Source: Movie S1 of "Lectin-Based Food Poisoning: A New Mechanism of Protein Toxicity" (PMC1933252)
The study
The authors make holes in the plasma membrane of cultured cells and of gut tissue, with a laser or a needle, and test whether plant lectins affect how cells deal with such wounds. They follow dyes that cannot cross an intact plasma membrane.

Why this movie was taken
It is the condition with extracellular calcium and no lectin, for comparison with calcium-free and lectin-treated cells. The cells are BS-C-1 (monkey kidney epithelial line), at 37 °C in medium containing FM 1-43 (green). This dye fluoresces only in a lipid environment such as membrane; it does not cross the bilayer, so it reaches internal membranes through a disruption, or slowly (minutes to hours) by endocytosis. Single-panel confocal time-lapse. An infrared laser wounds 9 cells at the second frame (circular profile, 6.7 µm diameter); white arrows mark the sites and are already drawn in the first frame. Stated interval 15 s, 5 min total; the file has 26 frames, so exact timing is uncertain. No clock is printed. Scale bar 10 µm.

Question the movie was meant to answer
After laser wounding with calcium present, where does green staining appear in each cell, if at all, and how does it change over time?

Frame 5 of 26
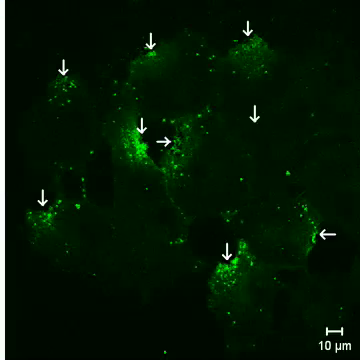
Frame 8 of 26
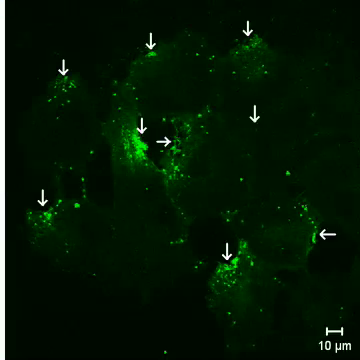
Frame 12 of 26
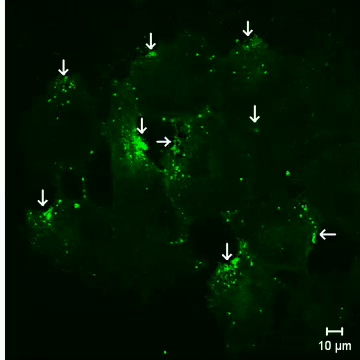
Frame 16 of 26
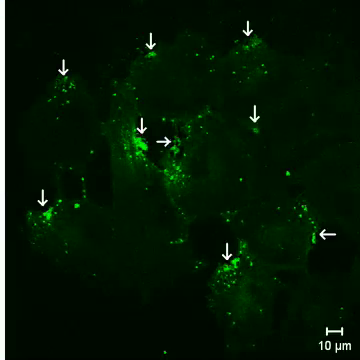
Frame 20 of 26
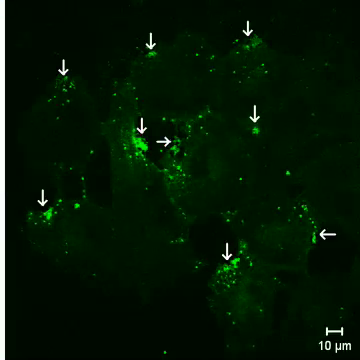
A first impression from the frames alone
Repeated, transient membrane staining away from the original wound. Frames: puncta at the gap tip step up at frame 7, stay, then become a dense hazy cluster clearly at frame 16. Much of the haze is lost within a frame or so while puncta remain. The arrowed wound in the same cell does not brighten. Inference: the step, decay and leftover puncta resemble a small second breach that reseals, possibly where edge tension concentrates. A pulse of exocytosis followed by endocytosis would look similar. The cell left of the gap dims in the same frame as the second rise, so a local contraction or focus shift could contribute. Secondary tearing or pulsed membrane turnover minutes after the first repair is not part of the stated design.

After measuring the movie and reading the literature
One healed cell may leak dye again
In one of nine laser-wounded kidney cells, a spot about 16 µm along its edge took on membrane dye again in two later steps, the second spreading inward as it does from a fresh wound; a brief second leak is the leading reading, but a local shift in focus is not excluded.

A hole in a cell's membrane lets FM 1-43 reach internal membranes; when it closes, staining should stop. The paper presents this movie as prompt closure in all nine cells, within 10–20 s.

First, the limits. There is no calcium, volume or second-membrane signal and no z-stack, so a second hole cannot be proved. A check of local focus came out partly against it: two spots on this cell's border brighten by about 40% with the second event, and two spots at the tip widen. Far spots stay steady, so the whole field did not shift.

What is seen is firm. In 1 of 9 cells, to the right of the central gap, stain near the arrow appears at frames 2–3 and its haze fades. About 16 µm away, at the gap tip, stain rises again twice. A blind search ranks these rises first and second among late events in the movie. The same measure gives 14–19 here, 9.9 and 7.8 at two other sites, and 3.9 or less at the remaining six. Haze goes from 37 to 46 at frame 7, and from 40 at frame 14 to 64 at frame 16. The arrowed wound does not brighten.

The first reader saw haze vanish within a frame. The core does lose about half its gain, but positions farther into the cell peak later, at frames 16, 18 and 21. Most of the first wounds, known holes, show the same near-then-far order, though two are irregular.

I therefore favour a second brief entry of dye, at about 50%, split between a separate hole (30%) and re-opening of the first wound's margin (20%). The tip was already stained from frame 3, so these are hard to tell apart. A local height change has about 25%. Membrane turnover after repair has about 20% and suits frame 7 better, since that event is mostly brighter puncta with little spread. A cloud around the nucleus also rises, but a neighbouring late-staining site could supply it, so I do not use it. Tension at the corner is untested.

Neither fair comparison repeats it: none of about 19 arrowed sites in S5 and S6 shows a spreading second pulse. The other three movies cannot test it.

The paper neither mentions nor plots the event; Fig 2a ends near two minutes. The nearest paper opened, PMC11672324, reports endocytosis around wounds for minutes after resealing. What remains new is one abrupt, spreading second pulse in one cell. Calcium imaging with z-stacks would decide its cause.

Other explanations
1. Local height, contraction or focus change in this cell (about 25%). For: border spots +40%, wider tip spots, left cell dimming at frames 16–17, thresholded gap end moving from y=151 to 160–161 between frames 7 and 17. Against: far spots steady, left cell rose at frame 7 and both regions fall at 17, most tip puncta do not brighten, and the arrowed wound loses only 1.7k while the tip gains 7.4k at frame 16.
2. Late exocytosis then endocytosis near a resealed wound (about 20%). For: endocytosis continues for minutes near resealed wounds; puncta persist. Against: haze rises by more than half in two frames and then appears up to about 15 µm away. It fits frame 7 better than 14–16.
3. Compression or display artefact (about 5%). For: block edges, frame 20 refresh. Against: two events at one place and graded peak times on two axes.
4. Dye passing from the left cell: not expected of FM 1-43; border remains visible. Unlikely, untested.

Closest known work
Nearest: PMC11672324 (passages opened). HUVEC laser wounds with FM4-64; endocytic puncta around the wound after resealing at 30–40 s, continuing for minutes and tied to membrane tension. Same: membrane activity minutes after resealing, around the wound. Left as new: an abrupt second rise at one edge site, with haze that spreads; not in the passages read.
PMC10161044 (passages opened): endosome exocytosis near wounds, lysosome exocytosis near and far. Differs: immediate, no second dye pulse in the passages read.
PMC3413670 (passages opened): repeated wounds reseal faster. Differs: the second wound is made by the experimenter.
PMC13762749 (passages opened): worm epidermis, ESCRT-III and tension at large wounds. Differs: passages read report no secondary breach.
PMC11527205 (abstract opening only): NINJ1 and membrane damage under stretch.
PMC5769656 (abstract opening only): signals from a wounded cell to neighbours.

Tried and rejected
Field-wide focus change or drift: rejected. Local focus change: tested, not rejected. Duplicate frames: none. Transfer of stain from the arrowed wound: no matching loss. New puncta: the count barely changes. Haze simply lost in one frame: half true in the core only. Repeats in S5: the largest late rise is a brightening edge fringe by another wound; others lie in a cell that fails to reseal. Left cell as mirror of the tip: timing inconsistent. Edge retraction: gap area inconclusive. Perinuclear cloud as proof of entry: withdrawn, since it overlaps a second late-staining site. Searches for re-opening or secondary rupture: no match.

